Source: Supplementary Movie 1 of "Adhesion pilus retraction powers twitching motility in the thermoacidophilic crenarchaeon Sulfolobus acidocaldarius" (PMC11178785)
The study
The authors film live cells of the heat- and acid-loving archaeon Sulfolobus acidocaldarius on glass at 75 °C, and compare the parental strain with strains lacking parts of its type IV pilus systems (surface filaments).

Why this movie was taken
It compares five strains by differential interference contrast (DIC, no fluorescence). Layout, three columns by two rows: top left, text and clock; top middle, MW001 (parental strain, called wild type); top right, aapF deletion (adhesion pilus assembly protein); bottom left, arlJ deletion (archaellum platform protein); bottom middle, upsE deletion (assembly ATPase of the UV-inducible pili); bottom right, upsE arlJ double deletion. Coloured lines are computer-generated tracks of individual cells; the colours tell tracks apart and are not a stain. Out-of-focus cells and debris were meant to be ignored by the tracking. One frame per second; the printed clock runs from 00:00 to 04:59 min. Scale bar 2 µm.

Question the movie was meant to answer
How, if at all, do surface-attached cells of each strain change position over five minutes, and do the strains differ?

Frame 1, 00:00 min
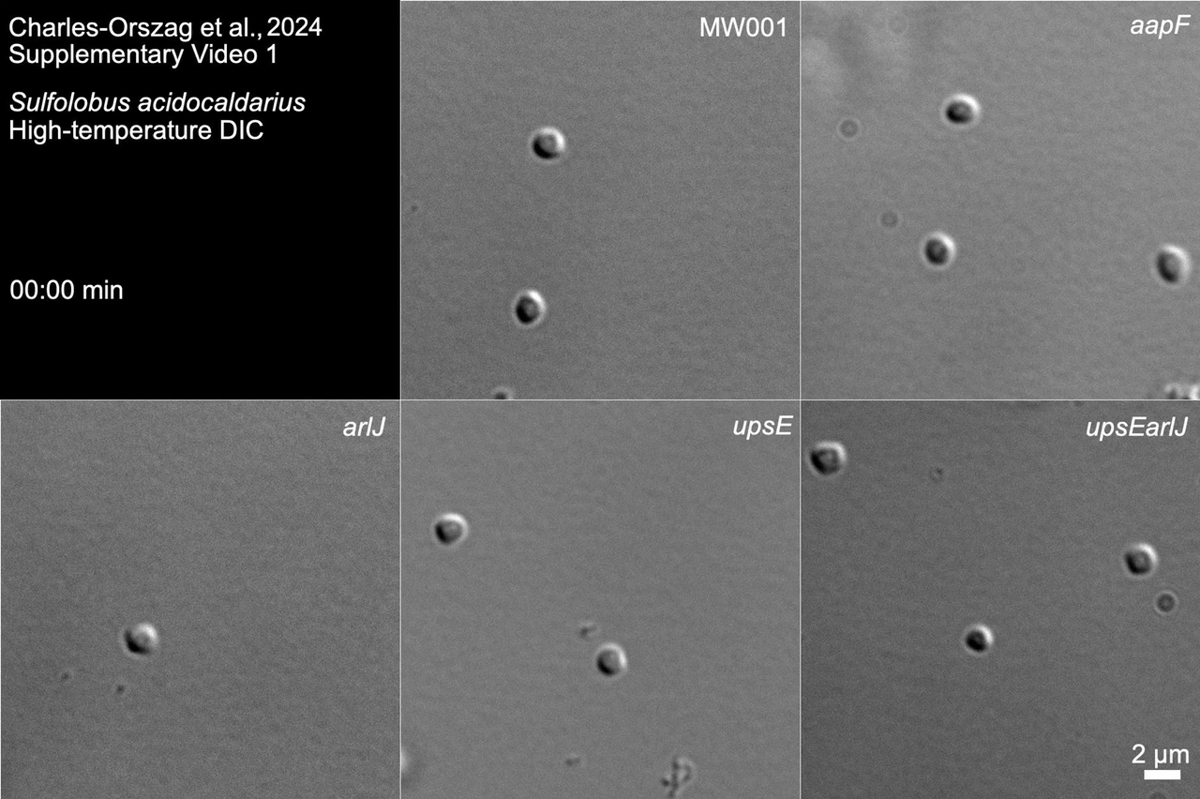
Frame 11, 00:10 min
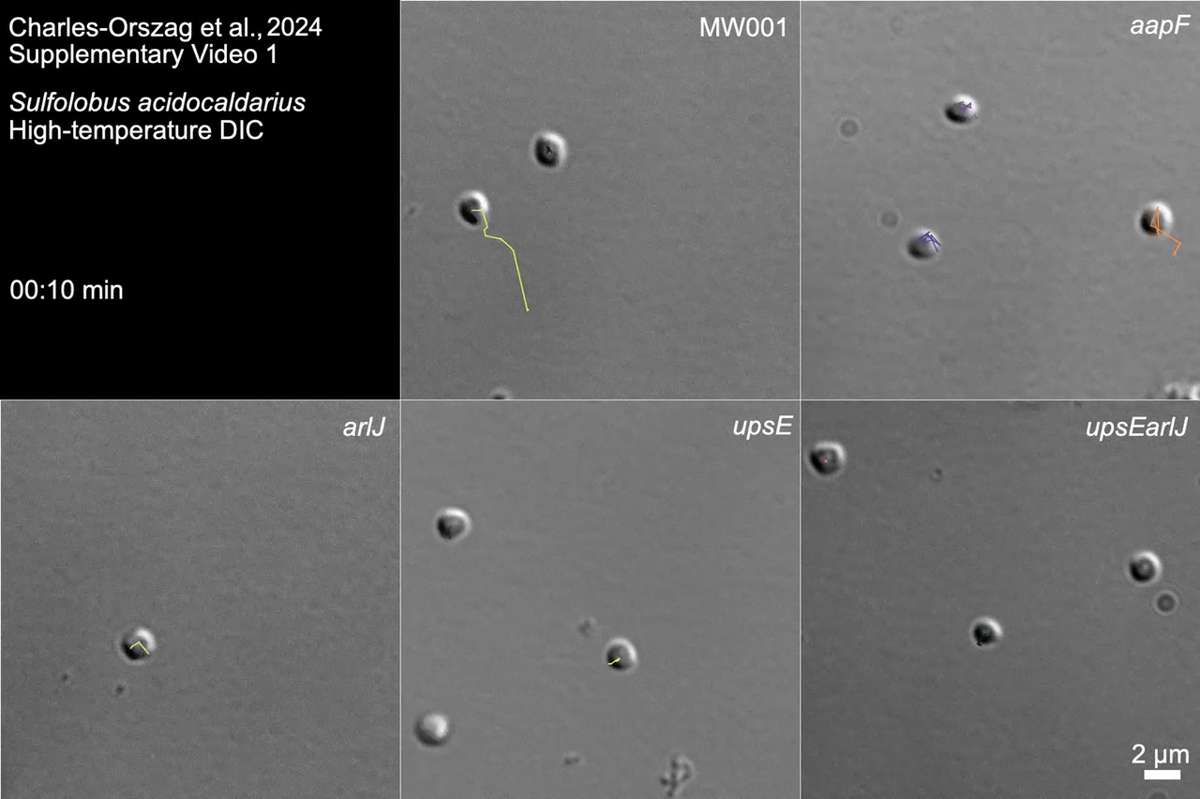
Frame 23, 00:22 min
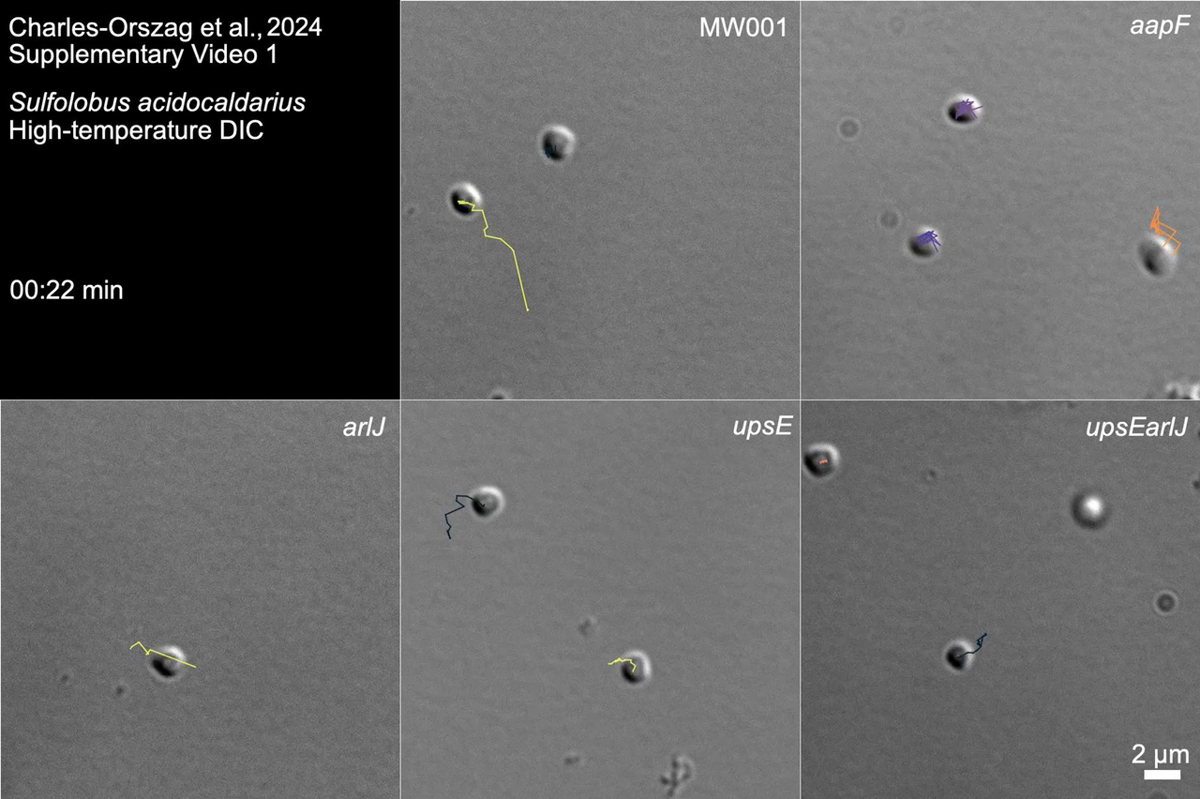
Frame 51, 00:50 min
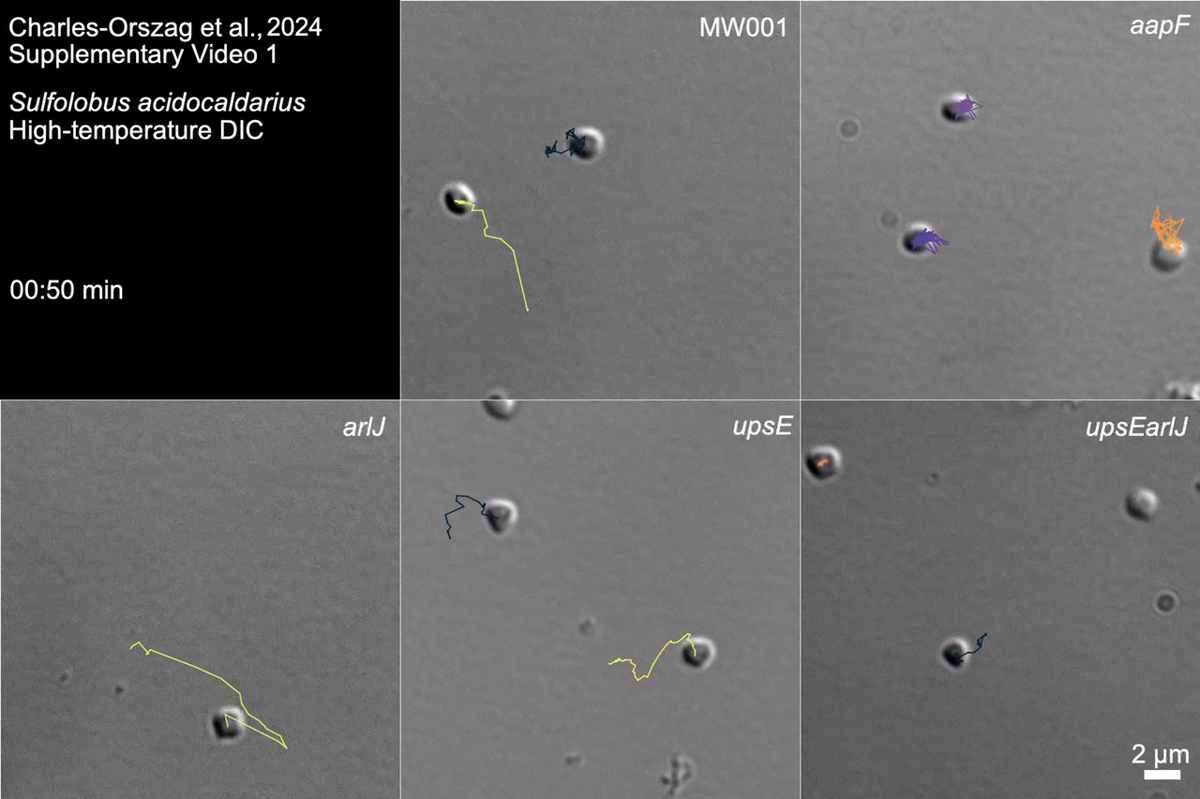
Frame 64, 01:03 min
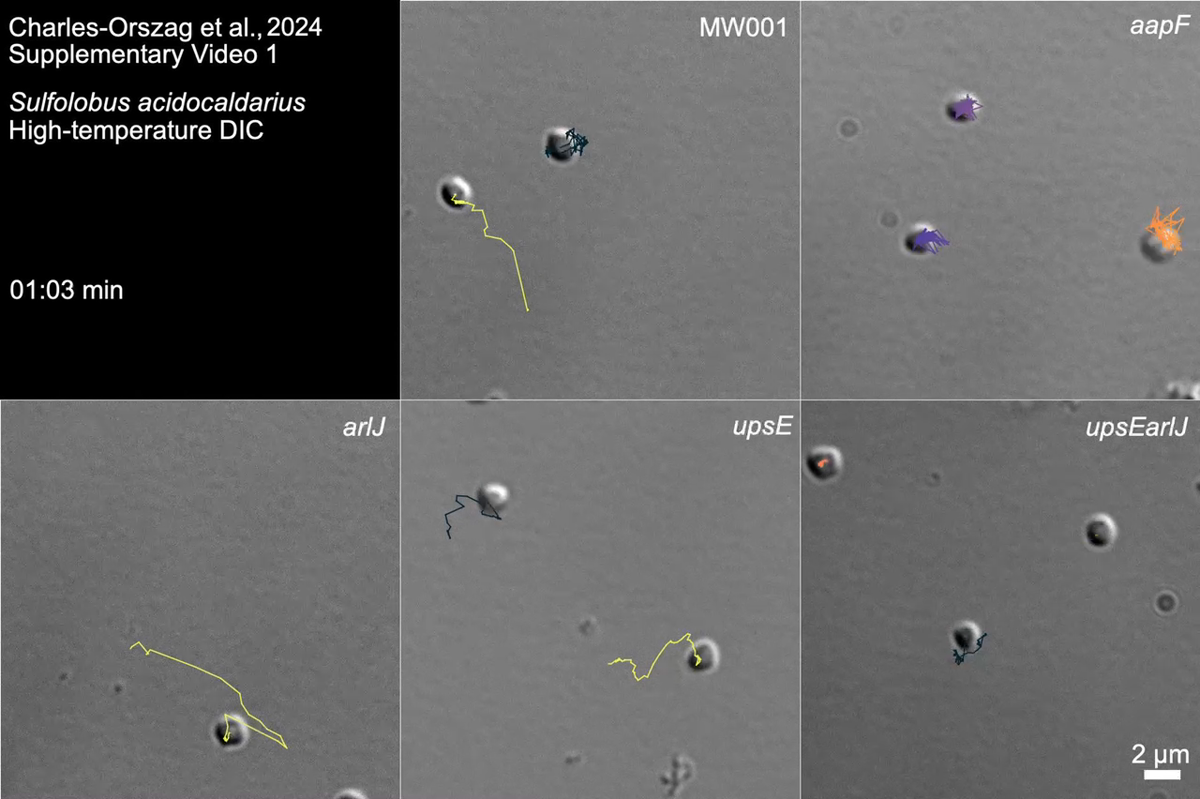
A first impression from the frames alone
Cells expected to keep only Aap pili walk over the glass in turning, stop-and-go paths. Frames: two double-mutant cells travel many micrometres in short turning steps, often in sharp relief. They pause, resume and take headings that differ from each other, while a third cell and a small ring-shaped debris particle in the same field stay put. The arlJ, upsE and parental cells also travel, but aapF cells do not. Known: archaea lack a recognised PilT retraction ATPase, and Aap pili are known mainly for adhesion. Inference: Aap pili extend, grip and retract to pull the cell, a twitching-like movement without the usual bacterial motor. A single bifunctional assembly ATPase, or retraction by spontaneous disassembly, could explain it. No filament is visible here, and lifted drift adds to some stretches.

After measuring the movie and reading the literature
Archaea with only adhesion pili still crawl
Two of three heat-loving archaeal cells expected to carry only their adhesion filaments crawl over glass in stop-and-go, turning paths, which is the source paper's own headline result and which it explains by those filaments shortening and pulling.

Not testable here: whether pili shorten in these unlabelled cells, and what motor does it. I saw no Aap-less double mutant, complementation or killed-cell control.

What is seen is clear. Tracking from DIC contrast with the drawn lines masked, 2 of 3 double-mutant cells, expected to keep only Aap pili, roamed: 14.2 and 9.3 µm from their starts, with mean square displacement slopes of 1.19 and 1.02. The third cell moved 0.09 µm net and a debris ring 0.03 µm, so the stage is not the cause. Headings turned and the two cells' steps were uncorrelated (0.03), which argues against a shared current. Two of two parental, one of one arlJ and two of two upsE cells roamed; 0 of 3 aapF cells did.

Several measurements complicate this. aapF cells take short-term steps as large as double-mutant cells, so what they lose is travel. The paper's Supplementary Fig. 1 agrees: aapF has the largest total path and median speed. Some straight stretches of the blue double-mutant track are defocused hops with the drawn line ahead of the cell, so lifted drift does contribute. Loose aapB and aapX cells make long, moderately aligned tracks that the paper attributes to convection.

Mechanism rests on other movies. In Movie 2, one labelled double-mutant cell carries long filaments; one straightens and the cell goes that way, about 4.9 µm in 20.5 s, ending in a blurred jump. In Movie 4, frame averages show a faint filament ahead of a cell that moves along it, but my line profile could not measure shortening. The paper measured retraction in 19 cells at about 0.3 µm/s. aapA cells have normal pilus numbers yet twitch little, so pili alone are not enough. Aap retraction as main cause: about 90%.

The source paper states the whole finding in its title, shows these very tracks in Fig. 1a-c, and discusses both mechanisms the reader offered, a bifunctional ATPase and intrinsic pilus instability. A 2021 paper from the same laboratory had described saltatory crawling and noted the missing PilT. One small discrepancy: WT retraction is 0.3 µm/s in the text but about 2 µm/s in Supplementary Fig. 2d.

Observation confirmed; pilus pulling well supported by the paper but only partly by what I could measure; motor open. Nothing goes beyond the source.

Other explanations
1. Convection or lifted drift as the main cause (about 5%). For: defocused hops; the paper reports high convection flows and rolling of loose cells in aapB and aapX; long tracks there are moderately aligned (axial resultant 0.53 and 0.67, n = 8 merged tracks each, weak). Against: uncorrelated, turning paths and a still neighbour and debris. It contributes to some segments.

2. Another appendage (threads), or aapF cells held down by extra archaella so that the comparison is indirect (about 3%). For: the paper itself raises archaella and thread tethering, and aapF is hyperarchaellated. Against: filaments seen with moving double-mutant cells, and reduced twitching in aapA, aapB and aapX. Complementation of aapF was requested in review and I saw no such data.

3. Tethered or free Brownian motion (about 1%). A slope near 1 alone cannot exclude free diffusion, but pauses in sharp relief and labelled motion along filaments argue against it. Tethering fits aapF.

4. Stage drift or tracking error (<1%): debris net 0.03 µm. An early identity swap was corrected.

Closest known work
PMC11178785 (source, opened): same cells, conclusion and mechanistic options; nothing is left as new.

PMC8383144 (2021, opened by search terms): same organism and laboratory; saltatory surface motility reminiscent of twitching, judged cell-autonomous, missing PilT noted. It differs in having no pilus mutants or pilus imaging in the passages read.

PMC11178815 (opened by search terms): AapB pilus structure from the same double-mutant strain (MW158); discusses metastability and disassembly. Structural only.

PMC12019362 (abstract only): bifunctional CpaF of Tad pili, a bacterial precedent.

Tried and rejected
First linking swapped the double-mutant cells and gave false step correlations (0.3, 0.53); joint assignment gave 0.03. One-second steps rejected for jitter. Step size rejected as a strain discriminator. The Movie 4 filament profile was inconclusive and only frame averages showed the filament. Movie 6 alignment came from merged drawn tracks, so it is weak. Checks failed.

